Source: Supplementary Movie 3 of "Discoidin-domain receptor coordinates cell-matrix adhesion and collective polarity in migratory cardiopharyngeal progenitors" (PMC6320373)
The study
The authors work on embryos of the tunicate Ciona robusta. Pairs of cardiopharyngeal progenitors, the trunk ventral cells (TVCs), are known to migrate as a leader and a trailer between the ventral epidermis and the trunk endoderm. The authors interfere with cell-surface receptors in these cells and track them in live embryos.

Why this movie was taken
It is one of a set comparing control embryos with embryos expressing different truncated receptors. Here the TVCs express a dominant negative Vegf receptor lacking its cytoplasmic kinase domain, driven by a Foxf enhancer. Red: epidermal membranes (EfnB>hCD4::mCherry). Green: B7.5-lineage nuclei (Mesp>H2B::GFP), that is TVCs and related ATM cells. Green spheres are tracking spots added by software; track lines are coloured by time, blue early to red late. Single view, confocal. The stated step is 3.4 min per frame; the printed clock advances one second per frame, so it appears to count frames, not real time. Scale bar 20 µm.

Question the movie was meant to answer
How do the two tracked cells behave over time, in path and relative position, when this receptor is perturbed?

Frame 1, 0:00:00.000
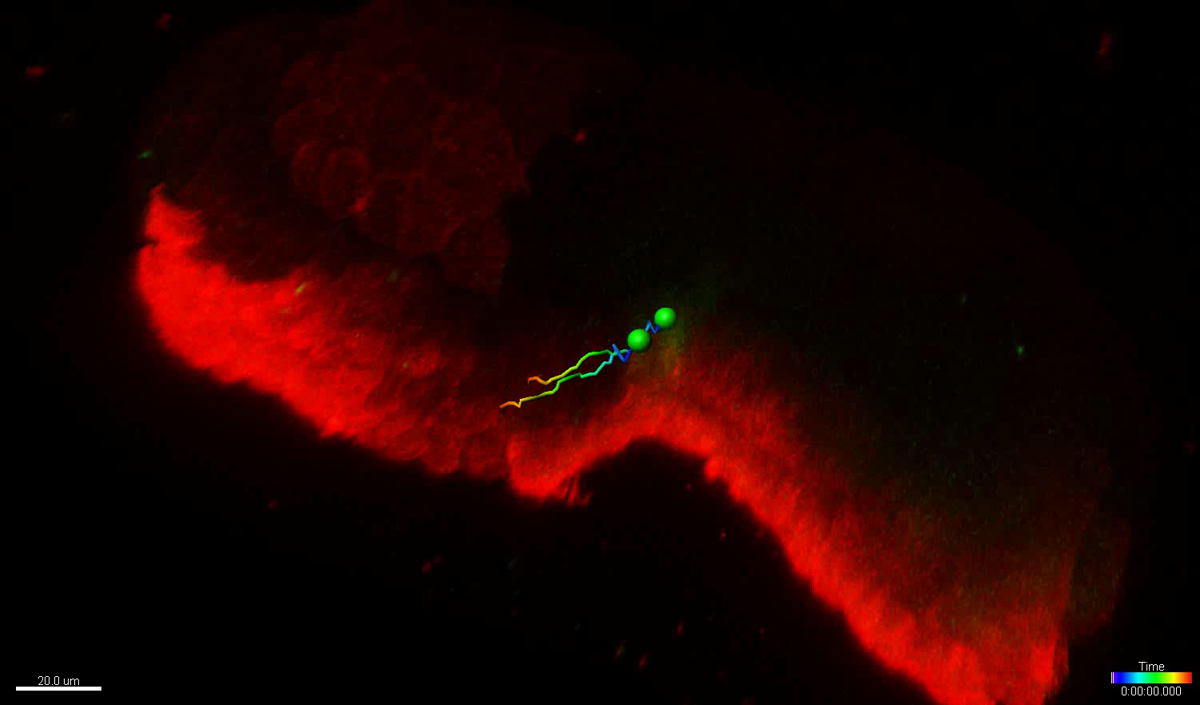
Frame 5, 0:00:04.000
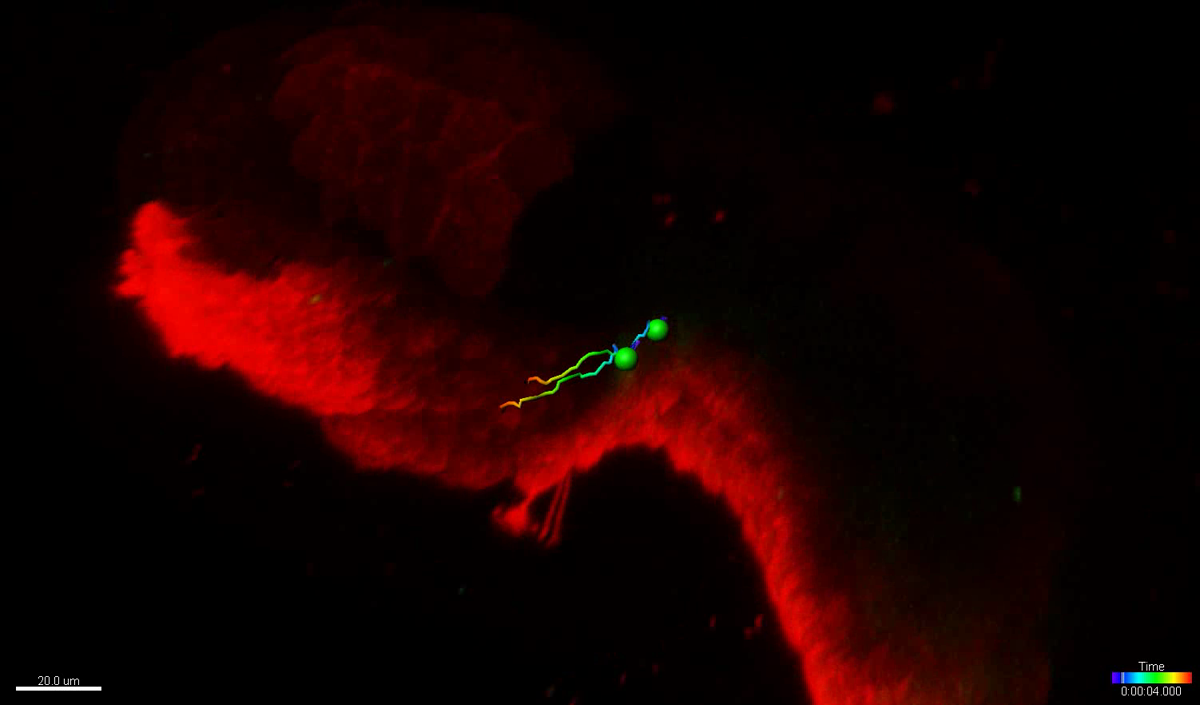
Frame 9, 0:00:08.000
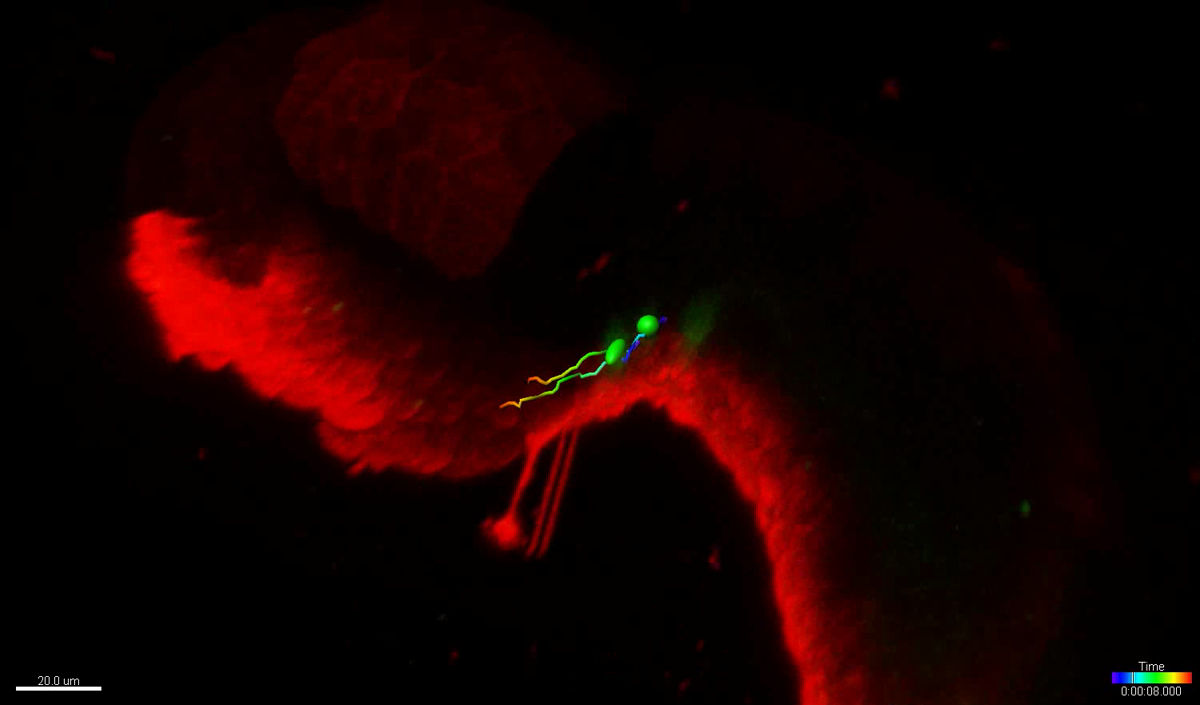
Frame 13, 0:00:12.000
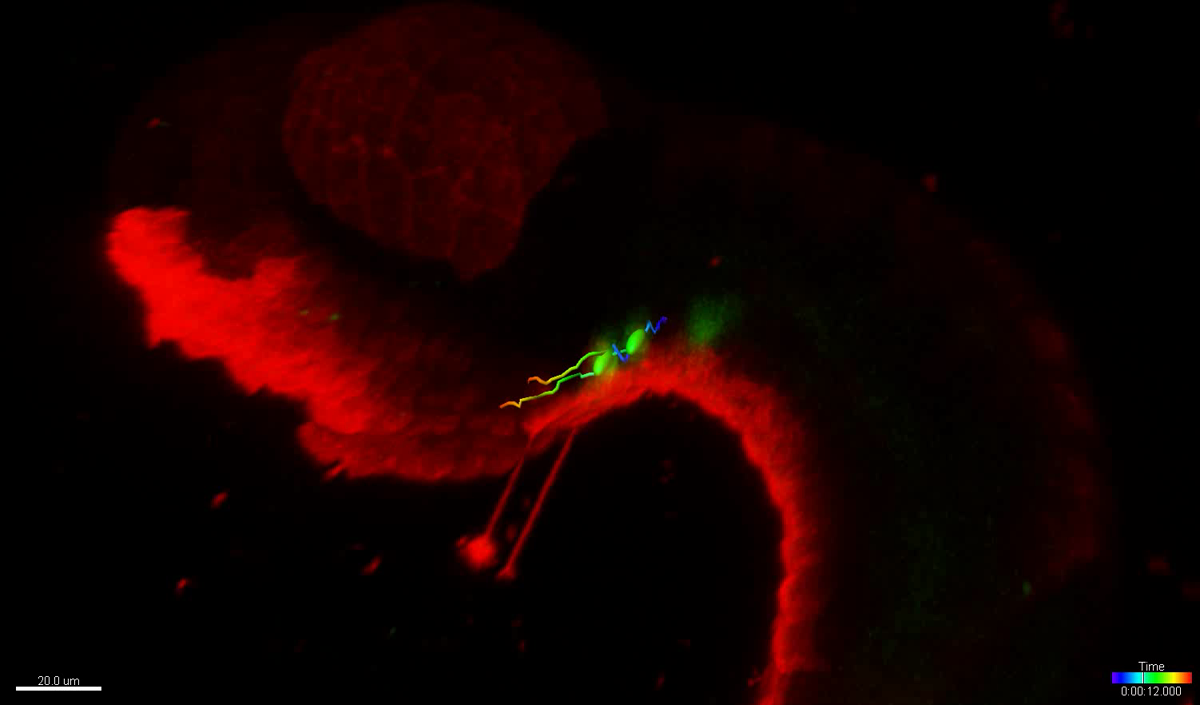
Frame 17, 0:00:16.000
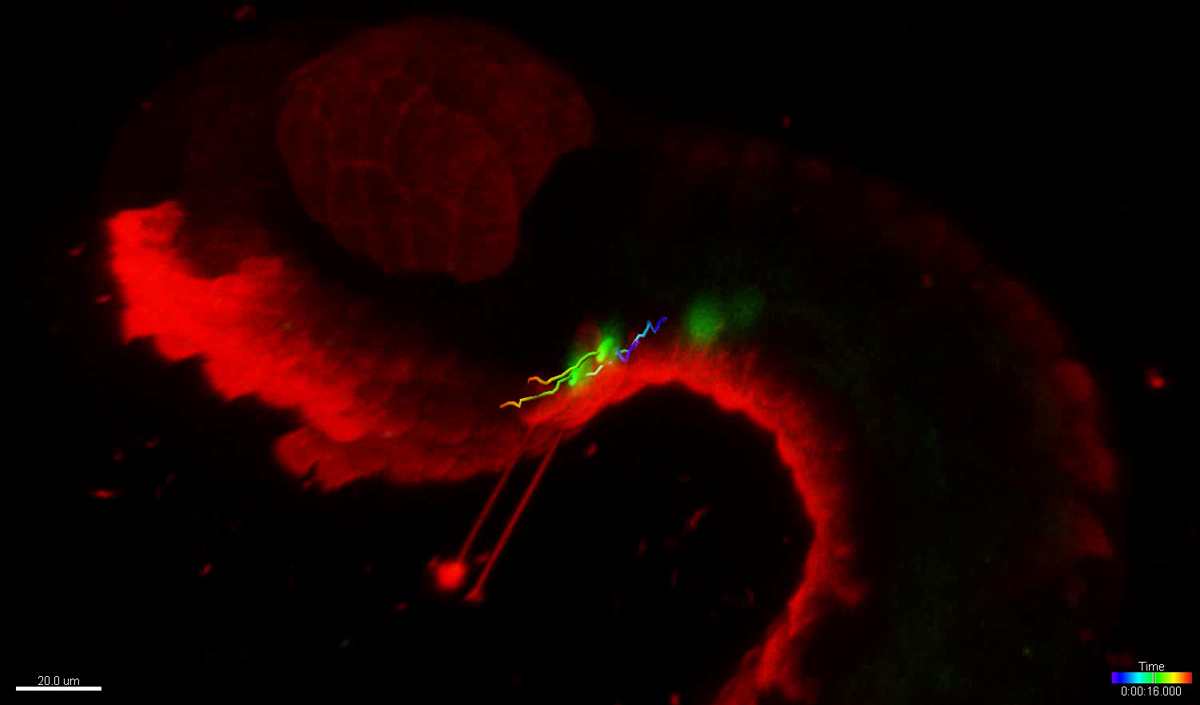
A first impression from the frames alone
The free ends of the epidermal strands travel outward and forward, so they are not simply tethers to a fixed support. The strands start as short stubs, stay straight and nearly parallel, and reach about 50 µm. My earlier reading was that membrane is pulled from cells stuck to the surroundings. The bulb does not stay put as a fixed anchor would: by eye it moves forward and away from the body by roughly 20 µm between frames 13 and 25, more than the nearby root, then nearly halts once lengthening stops. Either the epidermis extends stiff processes, or the far end is attached to something that itself moves, such as an extracellular coat, a neighbouring object or flowing medium. Ventral epidermis is known to secrete tunic material and to form sensory neurons, but nothing here links the strands to either. Strands also appear in the control movie, so they are not an effect of the receptor block.

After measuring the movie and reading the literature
Moving strand ends are probably stuck in place
Thin membrane threads trail from the belly skin of these sea-squirt embryos, and their far ends seem to travel, but companion movies suggest that the picture follows the embryo, so that ends stuck to the dish would look as if they moved.

The motion of the far ends is real in the images. Between frames 13 and 25 the bulb moves 20.7 µm forward and away from the trunk and the neighbouring free tip 22.9 µm; both then move about 3 µm up to frame 31. The first reader's numbers hold, for one bulb in one embryo.

The inference from them does not hold, because it assumes that a fixed anchor would look fixed in this view. That could not be tested in the main movie itself, which offers no stationary speck. The companion movies speak against it. In the Egfr-dn movie, the only one with a usable off-embryo speck, a fragment shed from the ventral trunk-tail junction keeps its distance from the speck (239-261 px) in 23 of 23 frames, while the line between them swings 29° one way and about 10° back, both reversing at the same step. In the control, 50-84% of detected points fit one shift and turn at each of 13 steps, 28° in total, and a straight cut edge, apparently the limit of the imaged volume, turns in the same direction. The simplest reading is that the view follows the embryo, so that points fixed in the dish appear to drift.

The main movie is consistent with this. Bulb and neighbouring tip stay 31-35 px apart while the line between them turns 20° and stops when the bulb stops. When the front strand disappears at frame 32 the bulb neither recoils nor drifts, so something other than its strand seems to hold it.

The embryos lacked a chorion and lay in sea water on glass. Patches of ventral epidermis probably stick there, and peel off as the tail bends, drawing membrane into threads like the retraction fibres of migrating cells. Strands appear in the main movie and 3 of 4 others, control included, so they do not need the receptor block.

Several measurements do not fit cleanly. The cut edge turns about 35° where the control blobs turn about 12°. The control pattern shrinks about 14%, the main pair 11%, and a Ddr-dn pair drifts apart. Turning out of the plane could explain these, but so could a slightly deforming coat. The glass, the registration of the main movie and the passive nature of the strands are inferred. An optical section at the glass, with beads on it, would settle the matter.

Fig. 1 and the text and supplement passages searched do not mention the strands.

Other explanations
1. Ends held in an extracellular coat or early tunic that itself moves (0.17). For: strands lie on the concave ventral side; the control pattern shrinks 14%, the main pair 11%. Against: the Egfr-dn fragments keep station with a speck about 57-61 µm away that was outside the embryo from frame 1; but those fragments have no visible strand, so the link to strand ends is by analogy.
2. Active stiff processes extended by the epidermis (0.07). For: straight, nearly parallel, lengthening. Against: bulb stays put when its strand disappears (1 event); strandless fragments move with a distant speck. No cytoskeletal label, so not excluded.
3. Flow pulling the ends (0.03). Against: loose particles leave no persistent track in stabilised medians, while bulb and tip keep a near-constant spacing.
4. Stage drift alone (0.03). Against: ends move more than the root and strands lengthen, so body and support do move relative to each other.

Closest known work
PMC11473597 (passages opened), the nearest: retraction fibres are membrane tethers drawn from the rear of migrating cells, with anchored spots and vesicles left at their tips. Same: tether, terminal blob, blob left behind. Differs: single migrating cells, not an epithelium on a bending embryo. What is left as new is only the setting, Ciona ventral epidermis; nothing new in mechanism is shown. PMC6320373 (source, passages opened): strands not mentioned. PMC8700272 (not opened): later study of the same migrating cells. PMC10986139 (not opened): larval tunic, a lead for rival 1. Six searches listed no paper on such strands in Ciona.

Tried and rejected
Automatic root detection in the main movie failed (search limit); roots are by eye. One script returned nothing and was split and rerun. Search for stationary specks in the main movie found none. Volume-edge rotation as a quantitative check failed in size and agreed only in direction. Ddr-dn: two end-blobs stay roughly 144-170 px apart over frames 29-39, through an abrupt swing at 38-39; the drift makes this suggestive only.

